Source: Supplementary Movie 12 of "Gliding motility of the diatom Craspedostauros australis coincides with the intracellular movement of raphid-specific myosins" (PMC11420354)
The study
The raphid diatom Craspedostauros australis glides on surfaces. Its rigid cell wall has a long slit, the raphe, with actin bundles beneath it. The authors tag actin and four raphid diatom-specific myosins with GFP, film live cells, and compare movement inside the cell with movement of the cell.

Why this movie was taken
It is one of several examples used to compare one myosin, CaMyo51B, with the motility of the cell over time. The cell expresses CaMyo51B-GFP and was filmed on a coverslip by TIRF microscopy, which shows only fluorescence close to the glass, so brightness can also change with distance from it. Upper panel: composite of CaMyo51B-GFP (green) and chloroplast autofluorescence (magenta). Lower panel: GFP only (grey), shifted and rotated using chloroplast tracking so that the cell stays horizontal and in place; the slanted black borders come from this registration. One frame every 0.1 s, 0.0 to 19.9 s on the printed clock. Scale bar 5 µm.

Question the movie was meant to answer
How does the CaMyo51B-GFP signal behave inside the cell, and how does this relate to the movement of the cell over time?

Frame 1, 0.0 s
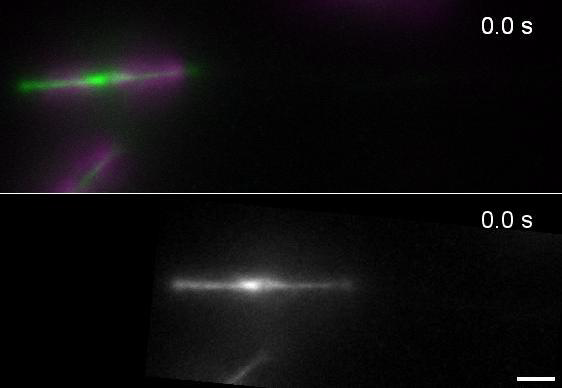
The diatom is a single rigid-walled cell, about 24 µm long here, that glides without changing shape. In raphid diatoms the raphe runs lengthwise in two branches, interrupted at mid-cell by the central nodule, with actin bundles just beneath it. In the prevailing model, myosins on these bundles pull, through the membrane, on adhesive mucilage strands that pass through the raphe and stick to the substrate, so that force directed toward one pole drives the cell toward the other. How the motors are coupled to the strands is unresolved. This experiment tests whether CaMyo51B travels along the raphe, and whether its direction and timing match those of the cell.

At this moment CaMyo51B-GFP lies in a narrow line from pole to pole, as expected for a motor on the raphe-associated actin, while chloroplast autofluorescence spreads more broadly around it. The myosin is unevenly distributed: it is brightest near mid-cell, stronger along one half, and weak along the other except for a faint patch at the tip. This may reflect motor accumulation, but a slight tilt away from the glass could also dim one half. A neighbouring cell shows a similar thin line. One frame cannot reveal whether the cell or its myosin is moving.

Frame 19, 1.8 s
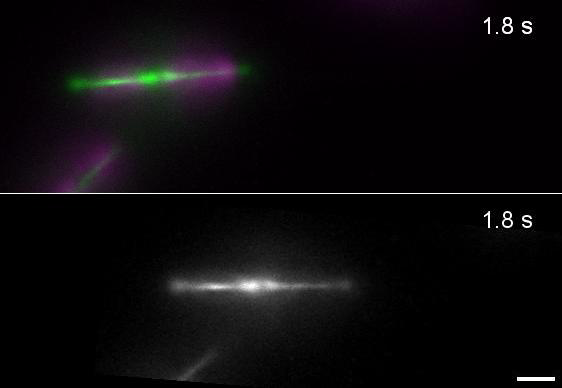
CaMyo51B streams rearward along the raphe while the diatom glides forward, with the half poor in CaMyo51B leading. The cell advances about 6-7 µm in 1.8 s, roughly twice as fast in the first 0.6 s (near 5-6 µm/s) as afterward (near 3 µm/s), while the neighbouring cell stays put, which rules out stage drift.

With the cell's own displacement removed, faint stretches of CaMyo51B run through the leading half toward mid-cell, at about 7 µm/s nearer the leading pole and 5-6 µm/s closer to mid-cell, falling to 3-3.5 µm/s as the cell slows. In the trailing half they move toward the rear pole at 2-3 µm/s, and a sharp bright streak stands out there from 1.5 s. This is the direction the prevailing model predicts, with motors moving backward along actin as the cell goes forward. They are patches of many motors, not resolved single spots. The mid-cell accumulation persists, and both halves brighten by a similar fraction, so the cell has probably settled closer to the glass or into stronger illumination; the trailing excess itself does not grow.

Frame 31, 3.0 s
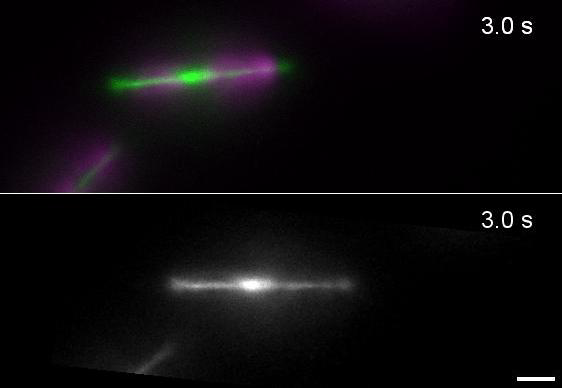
A bright stretch of CaMyo51B travels rearward down the leading half and runs into the mid-cell pool while the diatom keeps gliding forward. From about 2.0 to 3.1 s its outer end draws in toward mid-cell at about 4-5 µm/s relative to the cell, and by 3.0 s the pool is compact and bright. This can be followed frame by frame, so motors moving rearward together explain it better than local turnover or a mid-cell settling onto the glass. The stretch moves about as fast as the cell advances, so it stays nearly still relative to the glass, as expected if its motors pull on anchored strands, although no strand is visible. Weaker stretches in the trailing half move rearward at about 2-3 µm/s, and the earlier streak there loses its sharpness while the rear-pole patch persists.

The cell covers a little over 5 µm in 1.2 s, unevenly: from near 3 µm/s it quickens to 4-5 µm/s, slows around 2.5-2.7 s, then jumps in the last 0.2 s at roughly 7 µm/s. Such jerks could arise if strands load and release unevenly. The arrival at mid-cell accompanies the jump, but one coincidence cannot show that it drives it.

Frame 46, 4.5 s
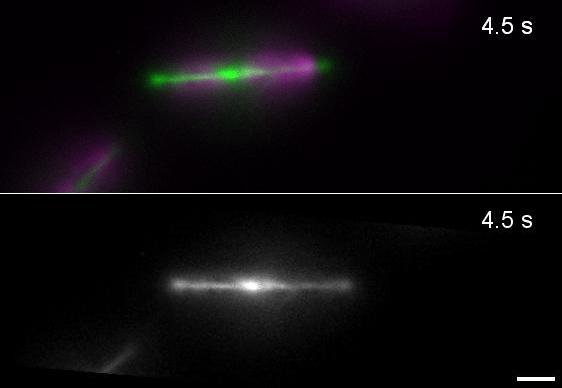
CaMyo51B keeps arriving at mid-cell in successive batches while the diatom glides on without reversing. After the large batch has merged, the mid-cell patch is less intense from 3.5 s; a shoulder reaches into the leading half, shortens by about 4.0 s and reaches forward again by 4.5 s. Each shoulder is a stretch of CaMyo51B moving rearward through the leading half, at about 4-5 µm/s just ahead of mid-cell and faster nearer the leading pole. In the trailing half the stretches move toward the rear pole at about 2-3 µm/s, so both raphe branches carry CaMyo51B in the same direction. Whether the same motors cross the central nodule is hidden by the bright pool.

The cell covers about 5 µm in 1.5 s in a stop-and-go rhythm: 1-2 µm/s until 3.3 s, above 5 µm/s until about 3.5 s, slow again around 3.8 s, then mostly 2-5 µm/s. Strands that grip, load and detach could produce such pulses, though none is visible. Because the cell speeds up while the shoulder is extended, the earlier pairing of a compact pool with a jump looks coincidental: the direction of CaMyo51B movement matches the gliding, its momentary brightness does not.

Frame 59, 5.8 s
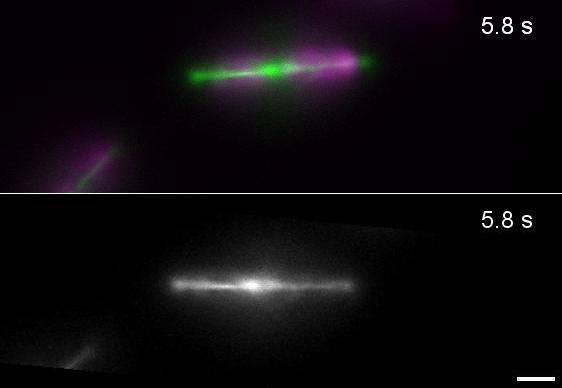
CaMyo51B continues to stream rearward through both halves, and a new sharp streak sets out in the trailing half as the diatom glides steadily forward. In the leading half the stretches still approach mid-cell at about 3-4.5 µm/s, and at about 8 µm/s farther forward. Just behind mid-cell a streak appears at 5.2-5.3 s, hardly moves at first, then starts toward the rear pole from about 5.6 s. Motors leaving the mid-cell pool, or arriving through it from the leading branch, would explain this. The streak appears while the cell is moving at 3-4 µm/s and remains as it speeds up, so again it matches gliding direction better than speed.

The cell covers about 5.4 µm in 1.3 s, mostly at 3-5 µm/s, without the earlier near-stalls. It also yaws about 3° by 5.3 s and swings back by 5.8 s. A rigid cell pulled unequally by its two raphe branches, or held at few points along them, could pivot this way. The adhesion is unlikely to be at mid-cell itself, because in this species the wall curves inward there and the central nodule cannot reach the glass (PMC13056149).

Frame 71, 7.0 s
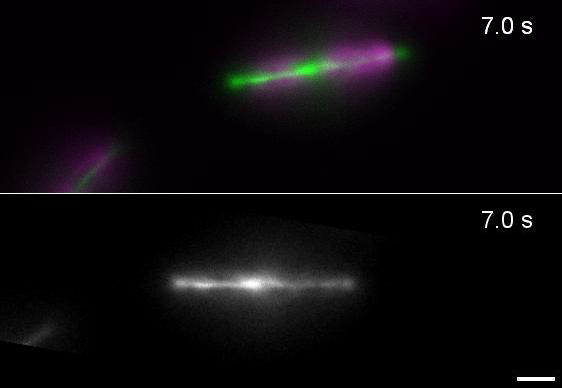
CaMyo51B shows its clearest rearward transport in the trailing half while the diatom keeps gliding forward. The bright streak that lay just behind mid-cell at 5.8 s moves steadily toward the rear pole, about 3.5 µm relative to the cell in 1.2 s, or 3 µm/s, leaving a dimmer stretch between it and mid-cell. In the leading half CaMyo51B also moves rearward, at about 4-5 µm/s near mid-cell and 8 µm/s farther forward. Motors moving together on actin would fit, in the direction the model predicts; a single contact point sliding rearward as the cell rocks could not easily produce the same direction at different speeds in both halves. The mid-cell pool stays put, so only part of the myosin is moving.

The cell covers almost 5 µm, averaging 4 µm/s, with a burst near 6 µm/s at 6.2-6.4 s. The streak is therefore slower than the cell and drifts forward about 1 µm/s relative to the glass, so its link to the substrate, if it has one, must stretch or slip. Later the cell yaws about 5°, as unequal pull or drag on the two raphe branches would produce.

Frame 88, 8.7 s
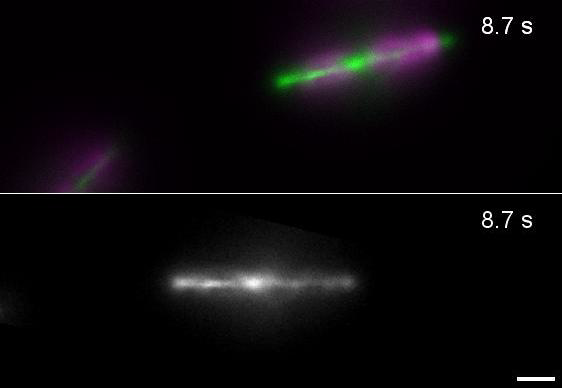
CaMyo51B keeps moving rearward in both raphe branches through a brief near-stall of the cell. The cell advances about 6 µm in 1.7 s: roughly 4-6 µm/s until 7.5 s, about 1 µm/s at 7.7-8.1 s, then back to about 5 µm/s near 8.6 s. Around the stall, stretches of CaMyo51B still move toward the rear at about 5 µm/s in the trailing half and 6 µm/s or more in the leading half, less distinctly than before. Motors that keep moving while the cell barely does would mean that their coupling to the glass slips or that other adhesions resist; neither strand nor adhesion is visible.

The stall brings no forward shift of CaMyo51B and no loss of the mid-cell pool. In the trailing half, the dim stretch behind mid-cell fills into a more continuous line by about 7.8-8.1 s, and by 8.5-8.7 s a distinct streak lies between mid-cell and the rear pole, with a dimmer stretch ahead of it again. This is probably the next batch on its way rearward. The cell yaws 4-5° by 7.3 s, swings partly back and drifts to a similar angle by the end.

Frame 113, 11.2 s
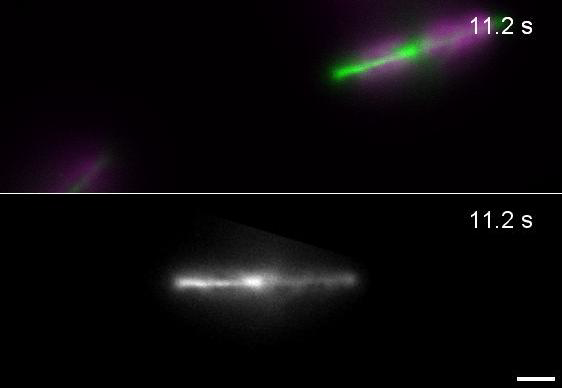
The rearward streaming of CaMyo51B slows and almost stops as the diatom itself nearly stalls. The cell covers about 7 µm in 2.5 s, quickening to about 6 µm/s by 9.8-9.9 s, then falling below 1 µm/s for most of 10.3-11.2 s, the longest slow phase so far, without reversing. Until about 10 s, CaMyo51B moves as before: the streak in the trailing half runs into the rear-pole region at about 4 µm/s by 9.3 s, and the leading half streams toward mid-cell at 4 µm/s or more. Once the cell slows, the bright stretches in the trailing half stay nearly in place, moving less than about 0.5 µm/s, and rearward movement in the leading half becomes faint and is lost by about 10.8-11.2 s.

Motors and cell thus stop together here, unlike in the brief stall near 8 s. A balance between opposing motors, or motors stalled against firm adhesions, could do this; neither is visible. The trailing half stays about twice as bright as the leading half while its streaks stand still, so accumulated CaMyo51B does not by itself mean propulsion. The cell also yaws a few degrees.

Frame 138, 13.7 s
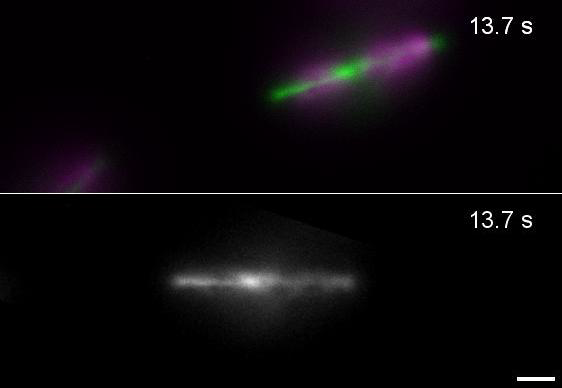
The diatom reverses, and CaMyo51B in its new leading half turns round with it. The cell holds nearly still until 11.6 s, then glides back with its formerly trailing, CaMyo51B-rich half in front. It covers about 8.5 µm, fastest at first (6-7 µm/s until 12.2 s), easing to about 4 µm/s and near 2 µm/s after 13 s. Through the pause the bright stretches stay in place; as the cell starts off, one in the new leading half moves toward mid-cell at about 4 µm/s, rearward with respect to the new heading. No turn of the myosin is seen before the cell moves, so which switches first cannot be told here. The new trailing half shows no clear transport until about 13.6 s. A tug-of-war between the motors of the two branches has been proposed for reversals (PMC13056149).

The leading half dims by about 30% between 11.9 and 12.2 s, during the fastest burst, while chloroplast signal also falls, then changes little. Transport at the measured speed could not empty it so fast, so that half probably lifted from the glass. It remains about 1.5 times as bright as the other half, and the mid-cell pool remains. The neighbouring cell, still until about 9 s, is slowly backing away along its own axis.

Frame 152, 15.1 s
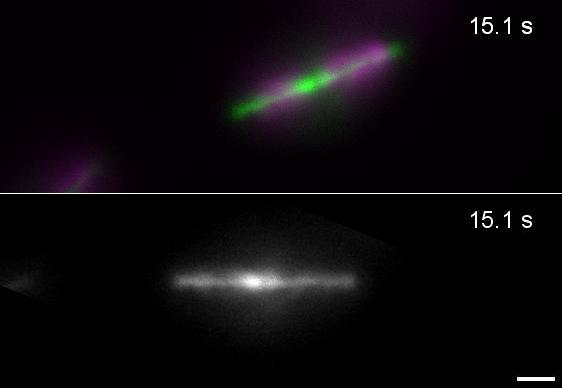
CaMyo51B now streams toward the new rear in both halves of the reversed diatom. In the leading half, faint stretches move toward mid-cell at about 4-5 µm/s; in the trailing half, movement away from mid-cell toward the new rear pole has become clear, at about 2-3.5 µm/s. The transport seen before the reversal is thus mirrored, including its faster movement in the leading branch, about 2 s after the cell itself turned. That the new trailing branch joined late suggests the two branches need not switch together.

The old brightness bias largely disappears. The leading half dims during the burst at 14.4-14.6 s, when the whole cell dims briefly, and from 14.8 s the trailing half and a shoulder of the mid-cell pool on that side brighten, so the two halves end nearly equal. Arrival of motors would fit the shoulder, but a rocking cell could level part of the signal. The cell covers about 5.5 µm in 1.4 s: roughly 3-4 µm/s at first, a burst near 7 µm/s at 14.4-14.6 s, then 3 µm/s or less, while yawing about 3-4°. The brightening follows the burst, so it cannot explain it.

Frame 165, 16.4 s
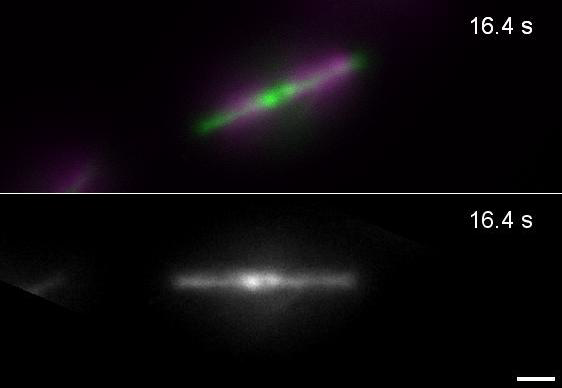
CaMyo51B streams toward the new rear although its brightness has not become biased that way. Bright stretches leave the mid-cell pool into the trailing half and can be followed for about 2 µm each, moving rearward at 2.5-3.5 µm/s, while fainter ones in the leading half approach mid-cell at roughly 5 µm/s or more. The direction of movement is therefore the mirror image of that before the reversal, while the two halves stay almost equally bright throughout. How much CaMyo51B sits in a half and which way it moves are separate properties, and the movement is the better guide to heading.

At mid-cell the pool persists, with its weaker second lobe toward the new rear; the two lobes lie about 2.5 µm apart. They were already present at the start of the movie, and probably mark the inner raphe ends on either side of the central nodule. The cell covers about 5 µm, quickening from near 3 µm/s to 5 µm/s, with little yaw. The streaks behind mid-cell quicken as well, to about 4.5 µm/s, without the trailing line brightening. This would fit motors that set the pace, or motors carried along by strands fixed to the glass.

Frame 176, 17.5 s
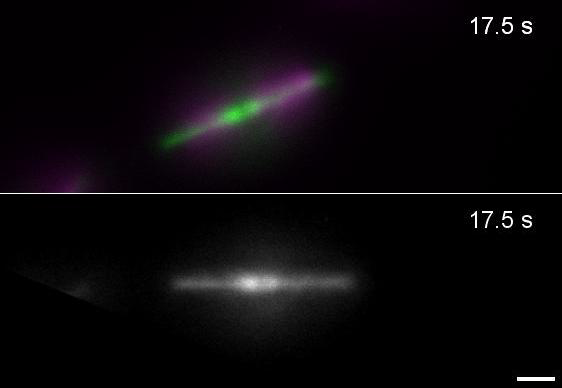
CaMyo51B keeps streaming rearward in both halves while the diatom makes one of its steadiest runs since the reversal. The cell covers about 5 µm in 1.1 s, mostly at 4-5.5 µm/s, with almost no yaw and no near-stalls. Just behind mid-cell, a stretch of CaMyo51B moves toward the rear pole at about 5 µm/s in 16.4-17.0 s, close to the cell's own speed, so it stays nearly still relative to the glass. In the leading half, faint stretches approach mid-cell at about 4-5 µm/s. Such a match is what motors pulling on anchored strands would give, although the strands are not seen and the outer part of the trailing half is too faint to judge.

The mid-cell pool persists but fluctuates: it tightens around its leading lobe by 17.0-17.1 s, then stretches toward the rear again by 17.5 s with its two lobes more alike. A batch leaving toward the rear, followed by new arrivals, would explain this; slight rocking is also possible. The line along the two halves stays weak and nearly even, so sustained gliding needs no visible rear enrichment of CaMyo51B, only its movement.

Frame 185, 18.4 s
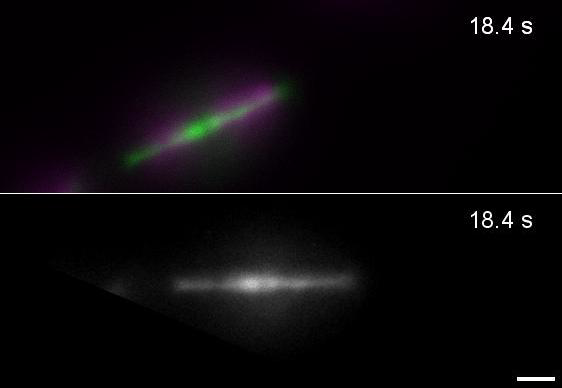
The diatom makes one of its fastest bursts, and CaMyo51B just behind mid-cell moves rearward faster with it. The cell covers about 5.5 µm in 0.9 s: near 4.5 µm/s at first, 9-10 µm/s at 17.6-17.8 s, then about 4-6 µm/s. A stretch in the trailing half moves toward the rear at about 5-6 µm/s around the burst, then slows to roughly 2.5 µm/s as the cell slows. Faster motors could drive the burst, but strands fixed to the glass and dragged past a freed cell would give the same pairing; an adhesion letting go would explain so sharp a pulse, though none is visible.

CaMyo51B dims by roughly 20-30% along the whole line during the burst, chloroplast signal falls by about 10%, and both recover mostly by 18.0 s. A momentary lift from the glass explains this better than motor loss, and blur along the direction of travel would not dim a line lying in that direction. From about 18.0 s a thin streak stands out behind the mid-cell pool, and the trailing half is now slightly the brighter of the two, by about 15%. It follows the burst, so it cannot have caused it.

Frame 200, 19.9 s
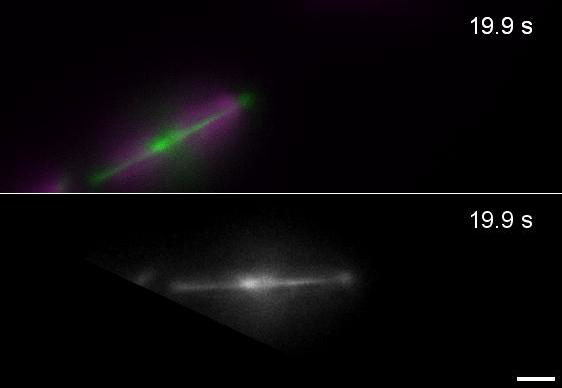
CaMyo51B is carried toward the new rear in the clearest mirror image yet of the streak seen before the reversal. From about 18.7 s a bright stretch extends out of the mid-cell pool into the trailing half and advances toward the rear pole at about 2-2.5 µm/s, becoming a thin, sharp streak by 19.6-19.9 s, with a rounder patch at the pole. In the leading half, faint stretches move toward mid-cell at about 4.5 µm/s. The whole cell is thus streaming one way, opposite to its gliding, and again faster in the leading branch than in the trailing one.

The trailing half is brighter than the leading half by about 20%, a modest bias that was already present at 18.4 s. The streak looks stronger mainly because the line narrows; neither half gains signal overall, so a cell settling or tilting on the glass may contribute to the sharpness. The cell covers about 5 µm in 1.5 s, mostly at 3-4 µm/s with a slow stretch near 2 µm/s around 19.0 s, and yaws about 4° at the end. The streaks behind mid-cell are slow while the cell is slow. Overall, the direction of CaMyo51B movement follows heading closely, while its brightness follows it loosely.

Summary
*Craspedostauros australis* is a rigid cell that glides along its raphe. In the prevailing model, myosins on the raphe actin pull adhesive strands rearward; this movie shows neither actin nor strands. From 0 to about 10 s the diatom glides one way in uneven pulses, mostly 3-5 µm/s, with near-stalls around 3 and 8 s and small yaws. It slows to below 1 µm/s, pauses until 11.6 s, then reverses and glides back until 19.9 s. In total it covers roughly 41 µm out and 35 µm back.

CaMyo51B-GFP lies in a line from pole to pole with a lasting, two-lobed mid-cell pool. Along this line, stretches of CaMyo51B stream toward the rear in both halves. Before the reversal they run at about 7-8 µm/s near the leading pole, 4-5 µm/s just ahead of mid-cell and 3 µm/s behind it. During the long slow phase (10.3-11.5 s) they nearly stop. After the reversal they run the opposite way: at once in the new leading half, from about 13.6 s in the new trailing half.

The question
CaMyo51B moves along the raphe against the direction of gliding, and its movement reverses when the cell reverses. The clearest cases are a stretch running through the leading half into mid-cell at 2.0-3.1 s, the trailing streak at 5.6-7.2 s (3 µm/s while the cell glides at 4 µm/s), and stretches leaving mid-cell toward the new rear at 15-17 s and 18.7-19.9 s. The timing fits too: movement and cell stop together before the reversal and restart together in the leading half. After 14 s, streaks just behind mid-cell speed up and slow down with the cell; before 10 s no such match is seen, and in the brief stall near 8 s streaming continues. Brightness is a poorer guide. The trailing half is 1.4-2.1 times brighter before and about 20% brighter at the end, but the halves are equal at 15-17.5 s, and sudden dimming in bursts is probably a change in distance from the glass. One reversal in one cell supports a role for CaMyo51B in gliding; it does not show that CaMyo51B drives it, since strands fixed to the glass could also drag motors rearward.

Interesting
1. CaMyo51B moves about twice as fast as the cell near the leading pole and more slowly than the cell behind mid-cell, and this gradient inverts with the reversal. Motors may run unloaded near the pole and slow where they pull on anchored strands; in this species only parts of the raphe can touch the glass (PMC13056149). The gradient is clear, the cause a guess. Imaging the motors together with interference reflection of the contact sites could test it.

2. The two branches do not switch together: the new leading half turns within a few tenths of a second of the cell, the new trailing half about 2 s later. Work on this species suggests a tug-of-war between branches at reversals (PMC13056149). Confidence is moderate, as the new trailing half was dim at first. Many reversals, aligned in time and filmed faster, and a CaMyo51B knockout would help.

3. The mid-cell pool survives the reversal, with two lobes about 2.5 µm apart from the start, probably the inner raphe ends beside the central nodule. Streaks run in on one side and leave on the other, but the pool hides whether the same motors cross. Photoconverting one stretch before it reaches mid-cell would show it.

